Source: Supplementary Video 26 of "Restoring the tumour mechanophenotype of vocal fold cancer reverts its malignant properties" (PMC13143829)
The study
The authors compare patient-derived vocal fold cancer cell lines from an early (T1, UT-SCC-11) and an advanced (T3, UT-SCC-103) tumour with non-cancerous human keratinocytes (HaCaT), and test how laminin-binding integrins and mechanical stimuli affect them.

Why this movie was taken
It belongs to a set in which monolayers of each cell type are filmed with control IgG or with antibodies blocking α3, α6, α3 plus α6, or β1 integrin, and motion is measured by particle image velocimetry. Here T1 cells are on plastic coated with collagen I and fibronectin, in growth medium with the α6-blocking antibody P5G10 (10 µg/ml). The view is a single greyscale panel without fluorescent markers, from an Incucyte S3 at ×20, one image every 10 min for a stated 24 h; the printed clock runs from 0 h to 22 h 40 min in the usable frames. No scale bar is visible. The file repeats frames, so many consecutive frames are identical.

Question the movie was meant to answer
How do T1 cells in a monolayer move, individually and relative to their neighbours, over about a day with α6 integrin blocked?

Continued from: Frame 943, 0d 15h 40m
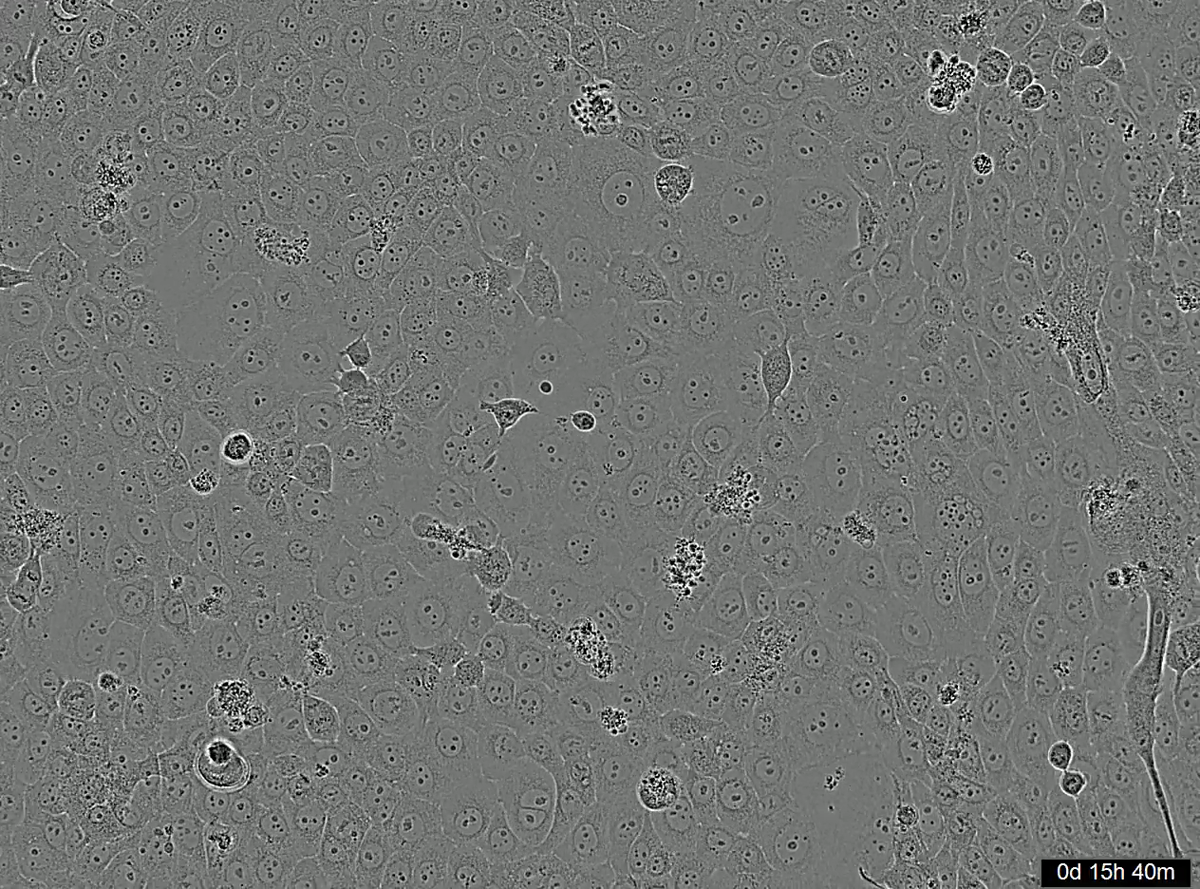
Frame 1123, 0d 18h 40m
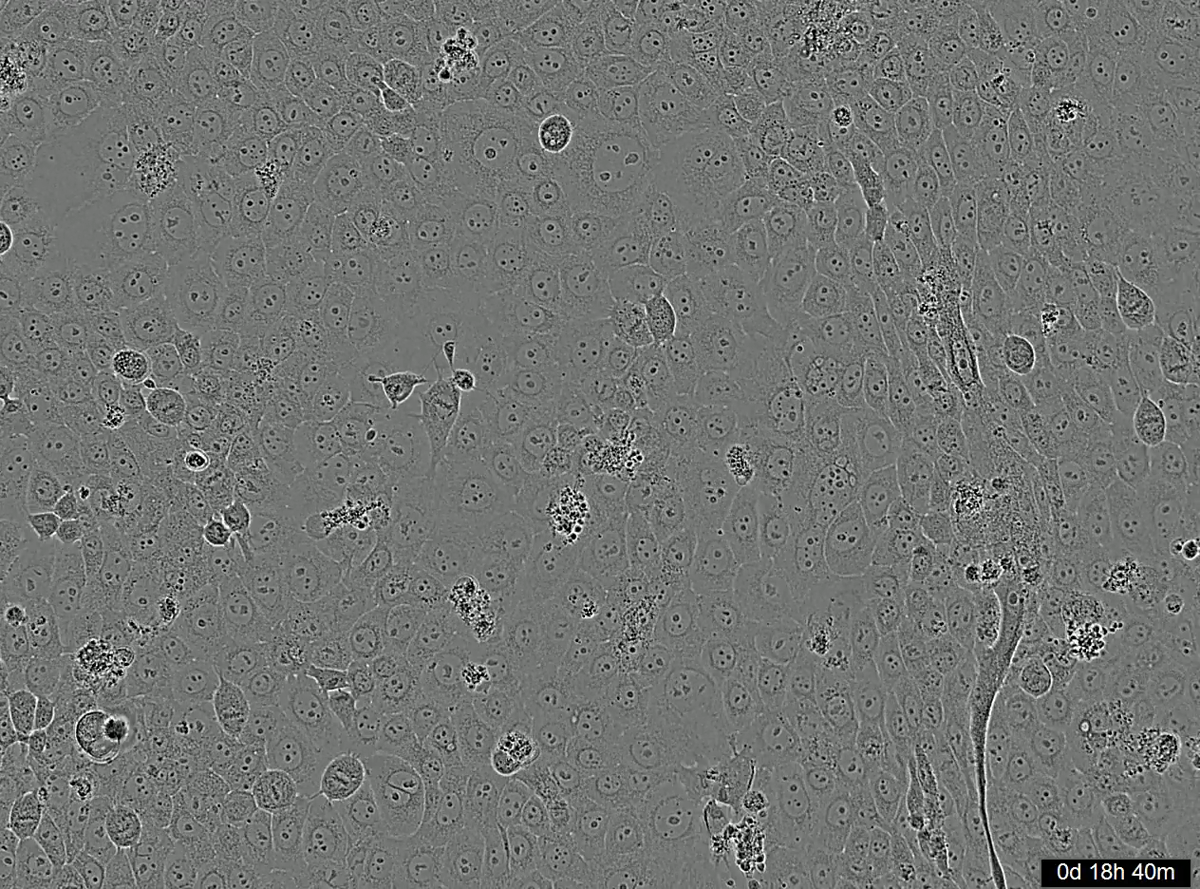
The sheet keeps travelling together while cells divide, stall or die within it. Left of centre, a cell with a central band at 17 h 40 min, probably aligned chromosomes, remains oval at 18 h 10 min and is two small daughters by 18 h 40 min, so detachment and division still succeed with α6 blocked. Nearby, a flat granular cell blebs by 16 h 10 min and shrinks to a compact body by 16 h 40 min, consistent with apoptosis. The long-stalled round cell turns granular and stays unspread, which also favours death. The tailed cell right of centre remains contracted, attached and undivided throughout, unlike a typical mitosis. Above centre, another round cell stays undivided for the whole interval.

At lower left, the process-bearing cell's original partner is now a dark, compact sphere against a pale, fluid-looking round body. From about 17 h the sphere slides to the body's edge. It could be a dying cell within or beside a vacuolated neighbour, or the condensed remains of one cell beside its own large swelling.

Cells share a main direction, with more upward motion at upper left. The long spindle and cells near it advance up to about half again as fast as cells near the centre, and cells ahead of it stay elongated across the flow, supporting local compression.

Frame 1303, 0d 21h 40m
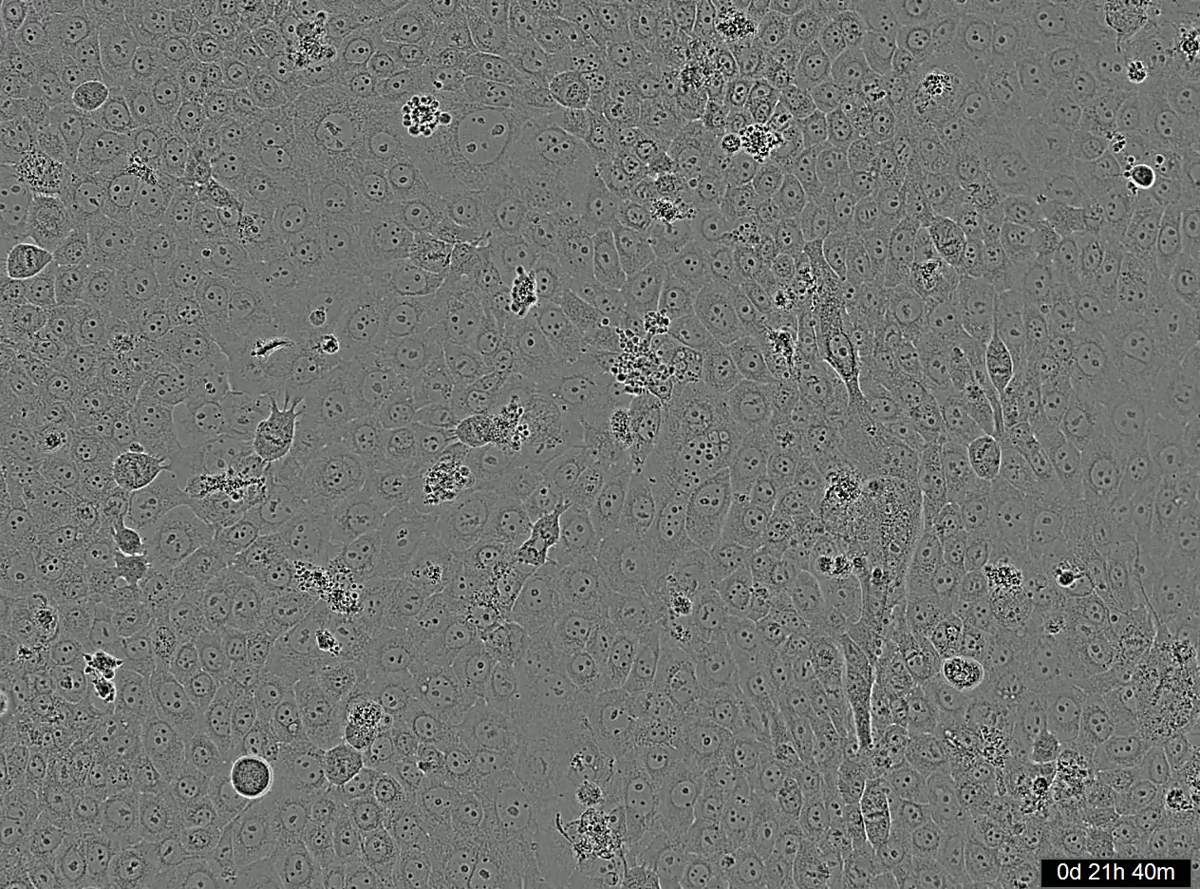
Cells still release, divide and regain the substrate under α6 blockade, while prolonged rounding again precedes death within the moving sheet. The latest daughters left of centre have nearly flattened by 19 h 10 min. Nearby, a flat cell rounds by 21 h 10 min and is two angular daughters by 21 h 40 min, as two neighbours contract on spiky retraction fibres, probably entering mitosis. A very large cell at lower left rounds within 30 min.

The round cell above centre, undivided since about 15 h, blebs by 21 h 10 min, probably apoptosis after about 6 h of stalled mitosis or lost attachment. Another at lower right has been round since 19 h 10 min.

The long spindle withdraws its thin tail mainly after 19 h 40 min, becoming shorter and thicker, so its distal anchorage or tension has probably given way. The process-bearing cell's former partner nears the field edge with its dark sphere now at the margin of the pale body, joined to the rim by a thin strand, so it is no longer clearly enclosed. Neighbours keep flowing together at nearly even speed, with a slight upward trend almost everywhere and a downward turn only at lower right.

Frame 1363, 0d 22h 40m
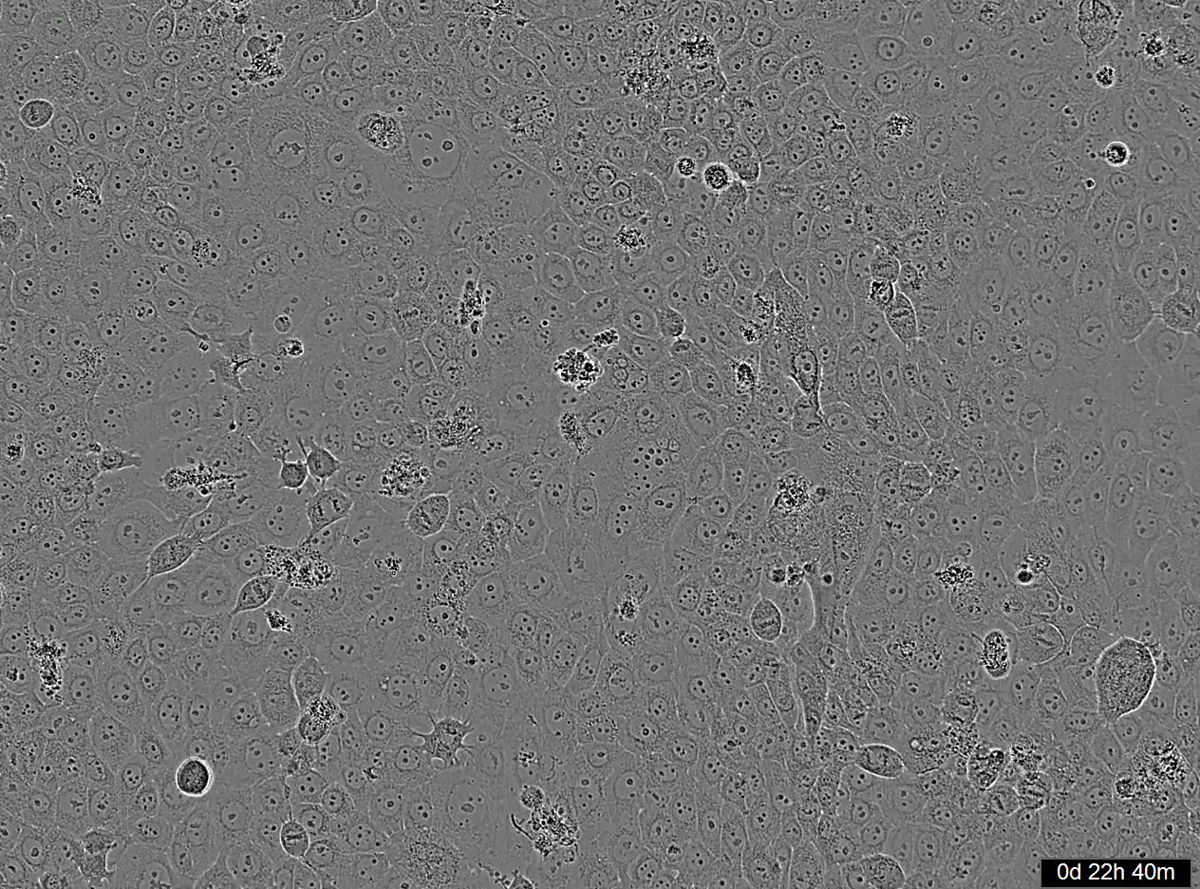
In its final hour the sheet still flows as a coupled layer, and its cells still release, divide and regrip with α6 blocked. The two cells on spiky retraction fibres at left were indeed mitotic: one divides by 22 h 0 min, the other about 10 min later, and their daughters turn angular and spread. Right of centre, an oval cell splits by 21 h 50 min and its daughters are nearly flat 10 min later. Beside the long spindle, a cell rounds by 22 h 20 min and forms a central band, probably aligned chromosomes.

Near the right edge, a very broad granular cell draws into a smooth egg shape by 22 h 40 min; it may be a polyploid cell entering mitosis. The large round cell at lower left remains undivided. Dying bodies at and above the centre condense into compact clusters, consistent with late apoptosis.

Neighbours keep a shared direction, but upper-central cells now also move downward. Collective motion therefore persists without α6, though its dependence on other integrins requires the control and β1-blocking movies.

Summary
The T1 cells act as a coupled epithelial sheet: junctions transmit force between neighbours while each cell grips the matrix through integrins. With α6 blocked, the sheet neither disperses nor stalls. It crosses an almost stationary plate at roughly one cell width per hour and travels about three-quarters of the field's width in the day. The flow starts diagonal, has turned to run straight across the field by about 9 h, diverges by 12 h 40 min, and still varies by region at the end.

Within this flow, cells repeatedly release, divide and respread. Most daughters flatten within 10 to 30 min, with bursts near 2 h and 5 h and divisions continuing past 22 h. Adhesion is therefore regained with α6 blocked, probably through collagen- and fibronectin-binding integrins. Other cells stay round for hours: one at upper left divides after nearly 4 h, one blebs at 13 h 40 min after about 11 h, another at about 21 h after about 6 h. No lasting gaps open, so neighbours appear to close over lost cells.

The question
This movie answers the question largely. T1 cells with α6 blocked move as a group: neighbours keep their places, nearly all regions share one direction at any moment, and that direction varies smoothly over many cell widths. Marks fixed to the plate shift only slightly, apart from one brief step near 12 h, so this is motion of cells over their substrate. Individual departures are mostly rounding, respreading and loosely attached bodies; clear wandering by flat cells was not seen, although they were not all tracked. Measured the same way, the sheet in the IgG movie also flows collectively but about 45% faster, and the α3-plus-α6 field moves at nearly the speed seen here. Slower flow with α6 blocked would contrast with prostate epithelial cells, where depleting α6 promotes collective migration (PMC9301336). With one field per condition, this cannot establish an antibody effect.

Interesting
First, some cells stay round for up to about 11 h and then bleb. In drug-arrested cells, death during mitosis competes with slipping out of it undivided (PMC3006339), so mitotic arrest could explain this, as could poor anchorage. The sequence is clear in several cells, but rounding and death were not counted in the IgG movie and may be unrelated to α6. A chromatin reporter with a caspase-3/7 dye, compared with IgG, would separate these.

Second, the rounded partner of the process-bearing cell becomes a cell-in-cell-like structure that can be followed from the first frame. It starts as one oval body with a faint outer rim, shows two lobes from about 5 h, and by 8 h the smaller lobe is a dark sphere against a pale crescent. The sphere stays compact, then slides to the margin after about 17 h. Entosis, in which one living cell enters another, is possible; mitosis can trigger it in attached epithelial cells, and most inner cells die (PMC5505699). A single dying cell with a large swelling fits about as well. Confidence in the identity is high, in the mechanism low. Membrane labels, confocal sections and ROCK inhibition could test it.

Third, a long spindle and nearby elongated cells lie across the flow from about 15 h 40 min, and the spindle shortens as its tail withdraws after 19 h 40 min. Cells there advance faster than those ahead of them, which supports local compression, with moderate confidence. Traction and monolayer stress microscopy with junction labels would test it.

